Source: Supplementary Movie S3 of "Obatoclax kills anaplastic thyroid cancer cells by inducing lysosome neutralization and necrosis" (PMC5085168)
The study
The authors treat cultured mouse and human thyroid cancer cells with Obatoclax, a small molecule designed as a pan-inhibitor of anti-apoptotic BCL2 family proteins, and examine where it goes in the cell and how it acts.

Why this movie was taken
It belongs to a set of live recordings, with and without the drug. D445 cells (mouse, Kras G12D, Trp53 null) were loaded with 50 nM Lysotracker Deep Red for 30 min, the medium was replaced, 500 nM Obatoclax was added and imaging was started. Green is the drug's own fluorescence; there is no added green label. Lysotracker, a dye retained in acidic compartments, is shown in a separate movie, not here. Single panel, inverted Olympus IX71 microscope, one image per min; the printed clock runs from 1 to 41 min. No scale bar.

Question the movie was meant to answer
How is the Obatoclax signal distributed in the cells, and does it change over about 40 min?

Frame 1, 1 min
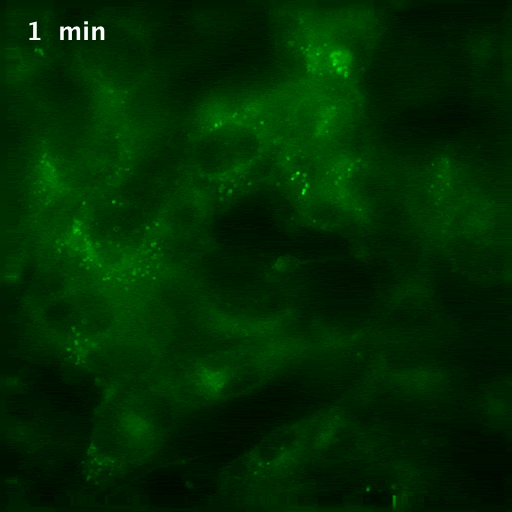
These thyroid cancer cells carry Kras G12D and lack p53, and they are meeting Obatoclax, a drug designed to occupy the groove of anti-apoptotic BCL2 proteins. Those proteins normally sit on mitochondrial and ER membranes, where they restrain BAX and BAK, so binding there would favour cytochrome c release. Obatoclax is also a lipophilic weak base, and in ovarian cancer cells it becomes concentrated in acidic, LAMP1-positive vesicles within an hour (PMC4780728). Because the drug itself fluoresces, the movie asks which of these places it occupies and whether that changes.

At 1 min the drug has apparently already entered the cells. A faint haze fills the cytoplasm, while the nuclei stay as dark ovals, as expected if it partitions into membranes rather than binding DNA. Many cells also hold discrete puncta clustered beside the nucleus, and a few look like small rings, suggesting vesicles with signal at their rim. In the companion Lysotracker recording of the same field, about four in five puncta coincide with a Lysotracker spot, against about a quarter by chance, so most are probably late endosomes or lysosomes. The brightest small group, in the upper cluster, carries almost no Lysotracker; these could be vesicles that are no longer acidic, or autofluorescent granules. Without a pre-drug frame, autofluorescence could contribute to the haze and the other puncta too. The cells remain spread, with no evident blebbing.

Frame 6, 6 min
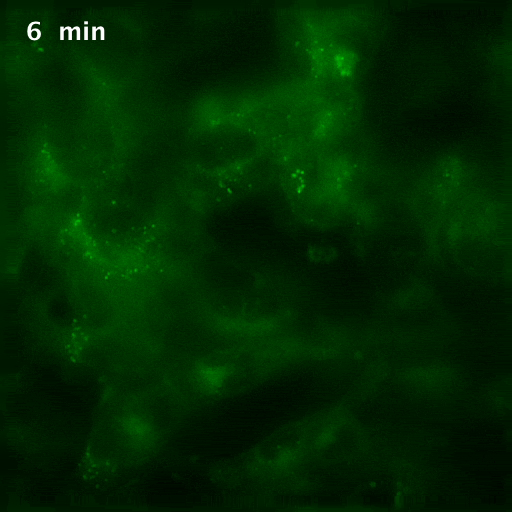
The cells are not visibly gathering more of the fluorescent drug over these five minutes. The perinuclear puncta largely keep their places and the curved cell's cytoplasmic haze does not rise, while distinct puncta across the field drop by about a third; bleaching or a small focus shift could explain that. A basic drug still loading into acidic vesicles should make them brighter, so either uptake was very quick or has barely begun. The lack of a visible rise also leaves room for autofluorescence, for instance from lysosomal lipofuscin, in the signal present at 1 min.

The vesicles themselves remain mobile. In the brightest small group, the puncta rearrange from a loose arc into a tighter cluster within minutes, but stay within the same patch of cytoplasm. This fits organelles jostling locally, probably with short microtubule-based moves, though one image per minute would miss fast runs. In the gap below them, a small tethered body has moved by several of its own lengths within the first minute, drifts part of the way back, and is nearly still from 5 min. That looks more like a loose fragment coming to rest than a crawling cell. The cells stay spread with dark nuclei, showing no overt apoptotic change.

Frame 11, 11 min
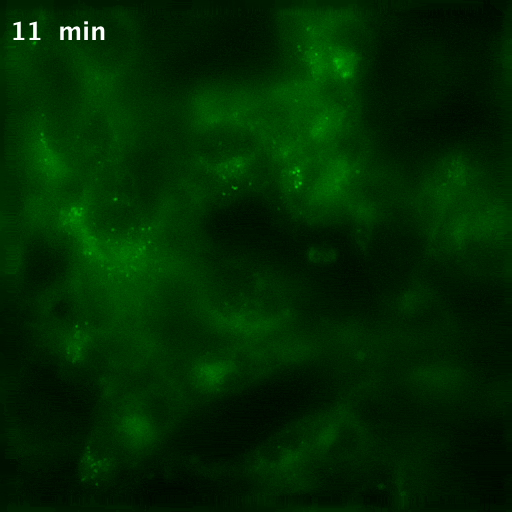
The cells may be starting to take up the drug into their membranes, but the change is small. From about 10 min the diffuse signal beside several nuclei looks slightly stronger, most clearly in the cell whose cytoplasm curves around its nucleus, while the gaps between cells stay dark. Lipophilic Obatoclax partitioning into densely packed perinuclear membranes, such as ER, Golgi or mitochondria, could do this; a slight focus shift that blurs vesicles into haze could too. The puncta do not brighten in step, so progressive trapping in acidic vesicles is still not evident, and autofluorescence remains possible for their baseline signal.

The vesicles keep shuffling within each cell. In the curved cell, those at one end of the perinuclear band draw into a tighter clump over several minutes, while others stay along the nuclear edge, probably through short microtubule-based moves. Their continued movement, with nuclei still dark and cells spread, argues against gross injury so far.

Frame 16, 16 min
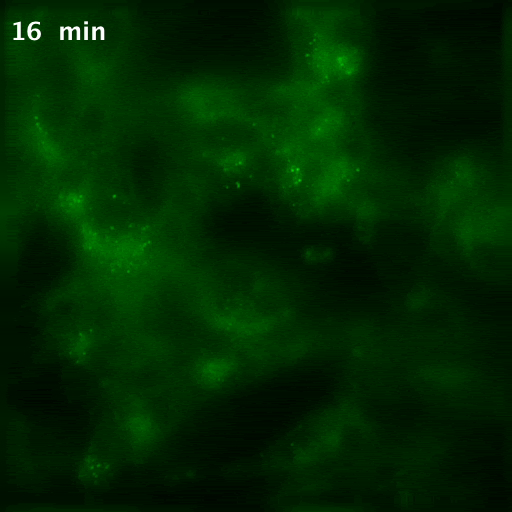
The cells are alive enough to move, and the fluorescence beside nuclei creeps up only slightly. In the curved cell, haze between the puncta looks a little denser from about 14 min, while the puncta themselves do not clearly brighten. That fits slow Obatoclax partitioning into perinuclear membranes better than trapping in acidic vesicles, but a focus change could still account for it.

The clearer event is steady movement of whole vesicle groups. The tight clump at the end of the curved band and the elongated group beyond it drift minute by minute in nearly the same direction, while the vesicles lining the curved cell's nucleus hardly shift. Shared drift suggests that the surrounding cytoplasm is being carried along, probably by crawling or actomyosin-driven reshaping, rather than each vesicle running on its own motor. The clump may therefore belong to a neighbouring cell, not to the curved cell as I assumed earlier. No blebbing or rounding is evident.

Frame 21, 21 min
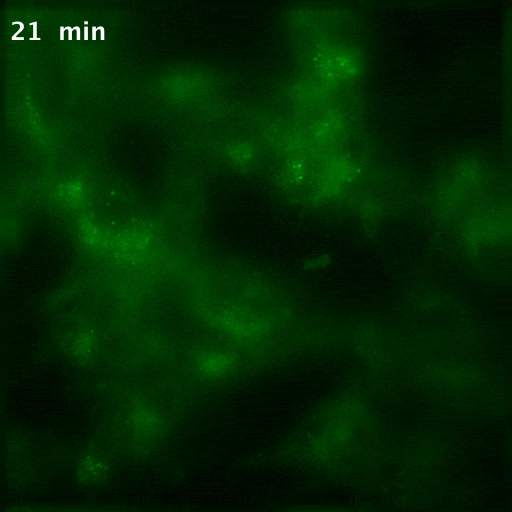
The cells still show no net drug accumulation at about 20 min, but their cytoplasmic signal is changing unevenly. The haze beside the curved cell's nucleus has levelled off, and its slight dip at 21 min is shared by the whole field, so it is probably an imaging flicker. Its neighbour's cytoplasm, and the cytoplasm joining the two, instead rise by roughly 5 to 10%. Slow membrane uptake should act on all cells alike, so a local gathering of cytoplasm is at least as likely. Distinct puncta fall by nearly half in five minutes, including those along the lower edge of the curved band, while the brightest small group stays sharp. Cell height, focus and bleaching probably contribute; vesicles losing their contents is possible, but there is no field-wide rise in cytoplasmic signal.

The cells themselves keep moving. The elongated vesicle group and a blurred patch of cytoplasm beyond the curved cell both advance away from its band, while the dim area between them widens and darkens, fastest from about 16 min. Cytoplasm is probably thinning or withdrawing there as the cells crawl, although a nucleus coming into focus could look similar. Vesicles bordering the curved cell's nucleus shift much less. No blebbing or rounding is evident, so motility continues without visible apoptosis.

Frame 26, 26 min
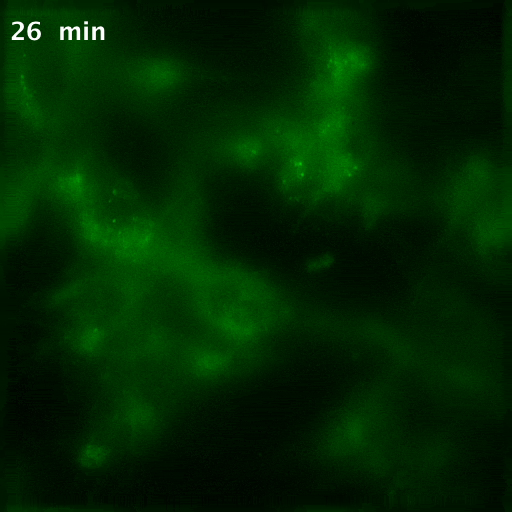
The cells are concentrating their fluorescence into thicker cell bodies rather than clearly taking up more drug. The cytoplasm joining the curved cell to its neighbour brightens by about 15% from 21 to 26 min, continuing the rise under way since about 10 min. That neighbour's nucleus stands out as a darker oval, and a long extension from it becomes traceable. Yet the average signal over the field does not rise, and the gaps keep darkening. In the companion recording, Lysotracker also holds its level in this same cytoplasm while it fades over the field as a whole. A change shared by two unrelated dyes points to cytoplasm piling up as the cells contract; slow drug entry into ER, mitochondria or other membranes could still add to it. The puncta do not brighten in step, and several groups blur, so growing acidic trapping has no support. The signal cannot tell BCL2 binding from simple lipophilic partitioning.

The cells keep reshaping. The blurred patch beyond the curved cell continues moving away from it, and the topmost vesicle group drifts as a unit. Fine strands become clearer at the edge of the brightest cell group, reaching into the gap; they are probably retraction fibres or filopodia. No blebbing or rounding is evident.

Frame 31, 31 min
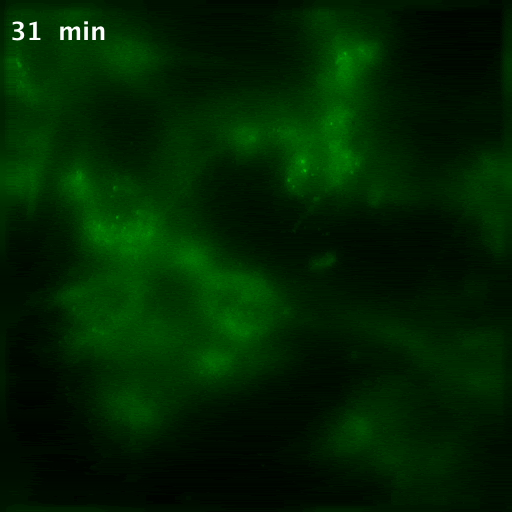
The cells are pulling in their edges more strongly, while their fluorescence still does not settle into a clear drug pattern. The small bright body below the large cell cluster travels toward the adjoining cytoplasm from 26 to 28 min and merges with its haze by 29 min. This looks like a trailing process being reeled in, probably by actomyosin contraction as adhesions release, although a separate cell sliding under its neighbour is possible. At the same time, the cell beside the curved one develops a sharp, tapering edge, and fine strands persist in the gap below the brightest group, now with small dots along them, which fits retraction fibres.

The neighbour's cytoplasm gathers into a denser knot next to the curved cell, which fits the piling up of cytoplasm seen at 26 min better than drug uptake. The field as a whole dims by about 7%, mostly in a single minute from 28 to 29 min; a step that abrupt and widespread is more likely focus or illumination than drug loss. Perinuclear puncta do not brighten, giving no sign of growing acidic trapping. Retraction could be ordinary motility or early stress, but no blebbing is evident.

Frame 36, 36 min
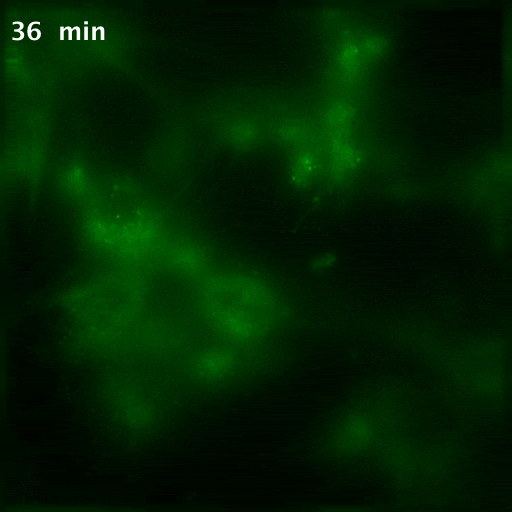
The cells keep withdrawing cytoplasm from the gaps, with no clear gain in drug fluorescence. The brightest vesicle group moves a little farther from the gap, while the fine strand below it keeps its outer tip and small dots almost fixed. A strand that stays put while the cell body leaves favours a retraction fibre, probably held by residual adhesions, over the filopodium I allowed at 26 min. The topmost vesicle group shifts in nearly the same direction, so that part of the cluster is probably still crawling or contracting together.

Elsewhere, the long diagonal process beyond the large cluster fades gradually, and a dim area above the curved cell darkens as neighbouring haze recedes. Thinning cytoplasm or a focus shift could explain both. The curved cell keeps its perinuclear haze, but puncta there and in other cells stay level or blur. Late acidic trapping therefore gains no support, and uniform membrane loading looks less likely. No blebbing or rounding is evident.

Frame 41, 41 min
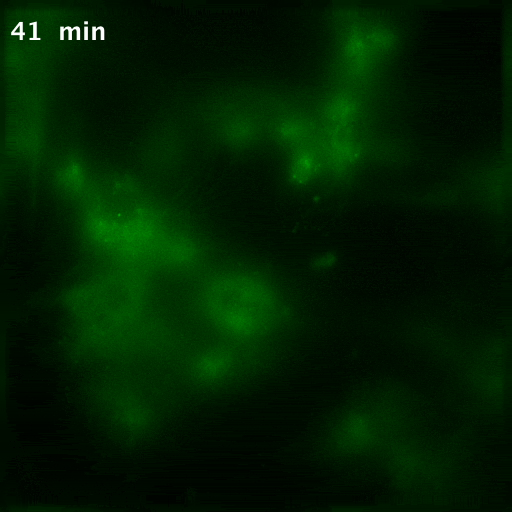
The cells finish with their fluorescence more diffuse and less punctate, without a clear rise in drug signal. In the curved cell, perinuclear puncta sink into a haze that holds or rises slightly, and vesicles in the brightest and topmost groups also blur. Release of vesicle contents into the cytoplasm could do this, but blurring in several separate cells also fits a focus drift, with bleaching adding to it. One punctum at the curved cell's nucleus stays sharp, so any defocus is not equal at every height.

The brightest group moves only slightly, and the retraction fibre below it fades to a few fixed dots, probably residual membrane or adhesion remnants. Fine oblique strands persist beside the curved cell.

Over 41 min the signal stays cytoplasmic and perinuclear, excluded from nuclei, with no progressive brightening of vesicles. Most vesicles seen at 1 min coincided with Lysotracker in the companion recording, so acidic trapping may have been complete before the first frame, though a pre-drug image would be needed to exclude autofluorescence. Lysotracker spots in these cells almost vanish by 41 min, whereas they persist in the drug-free Lysotracker recording. Loss of vesicle acidity is therefore plausible, alongside defocus and bleaching. The cells show no overt blebbing.

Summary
Obatoclax is built to block anti-apoptotic BCL2 proteins, which restrain BAX and BAK on mitochondrial and ER membranes. It is also a lipophilic weak base. In ovarian cancer cells it collects in lysosomes and makes them less acidic within 15 min (PMC4780728).

At 1 min the thyroid cancer cells already hold perinuclear puncta and a faint cytoplasmic haze, with dark nuclei. The vesicles shuffle locally but do not brighten; distinct puncta fall by nearly half by 11 min and by three quarters by 21 min. At 31 min a few remain, mainly in the upper cluster and the curved cell, and by 41 min nearly all have blurred into haze. Vesicles releasing their contents, or losing the acidity that retains a basic drug, could cause this. Focus drift, cell thickening and bleaching could too.

Meanwhile the cells reshape. The upper cluster narrows, gaps darken and widen, and fixed strands remain where cytoplasm withdrew (31–41 min). Haze brightens where cytoplasm gathers, but the field's mean signal stays nearly level to about 28 min, then falls, ending about a quarter lower. Crawling or actomyosin contraction probably drives the reshaping. No overt blebbing appears.

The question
The movie answers this partly. The signal is cytoplasmic, concentrated beside nuclei and excluded from them. It changes from clearly punctate plus hazy (1 and 11 min), through fewer puncta (21 and 31 min), to mostly diffuse (41 min). Vesicles do not brighten progressively, and total fluorescence does not rise.

In the companion Lysotracker recording of these cells, about 80% of the puncta at 1 min coincide with Lysotracker, against 27% by chance, so Obatoclax has probably reached acidic vesicles before the first frame. Without a pre-drug frame, lysosomal autofluorescence is not excluded. Lysotracker puncta also disappear here but persist in the drug-free recording. In the curved cell Lysotracker falls by more than half while the haze rises by about 17%. Loss of acidity would fit; defocus, bleaching and cell thickening cannot be separated from it. The haze does not identify mitochondria, ER or BCL2 binding.

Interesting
1. Cells retreat from gaps, leaving dotted strands, clearest at 31 and 41 min. Retraction is fairly certain. Gaps also open in the Obatoclax-only recording, and cell contents move farther in both drug recordings than in the Lysotracker-only one. A drug effect is therefore plausible, but there is one field of each and light damage is possible. Vehicle with identical illumination, a paxillin reporter and a myosin inhibitor would test this. The strands, probably near the substrate, are still visible as vesicles blur, so the vesicles may lie above the focal plane. Z-stacks would check that.

2. The brightest small vesicle group, in the upper cluster, carries almost no Lysotracker even at 1 min, while most other puncta do. These may be vesicles that are no longer acidic or autofluorescent granules. The absence is fairly certain, the cause is not. Some other vesicles look like small rings; the signal may sit in the limiting membrane, or defocus may make rings. A pre-drug frame, LAMP1, a pH reporter and galectin-3 to detect rupture would distinguish these.

3. A small body on a thin tether lies in the central gap at 1 min. It has jumped toward the tether's far end by 2 min, drifts partly back, and is almost still from 5 min; between 18 and 21 min it turns from a ring-like outline into a short tilted rod. It may be a cell fragment or loose debris coming to rest, or a migrasome-like remnant. The displacement is certain, its identity is not. Membrane dye and tetraspanin-4 labelling would help.

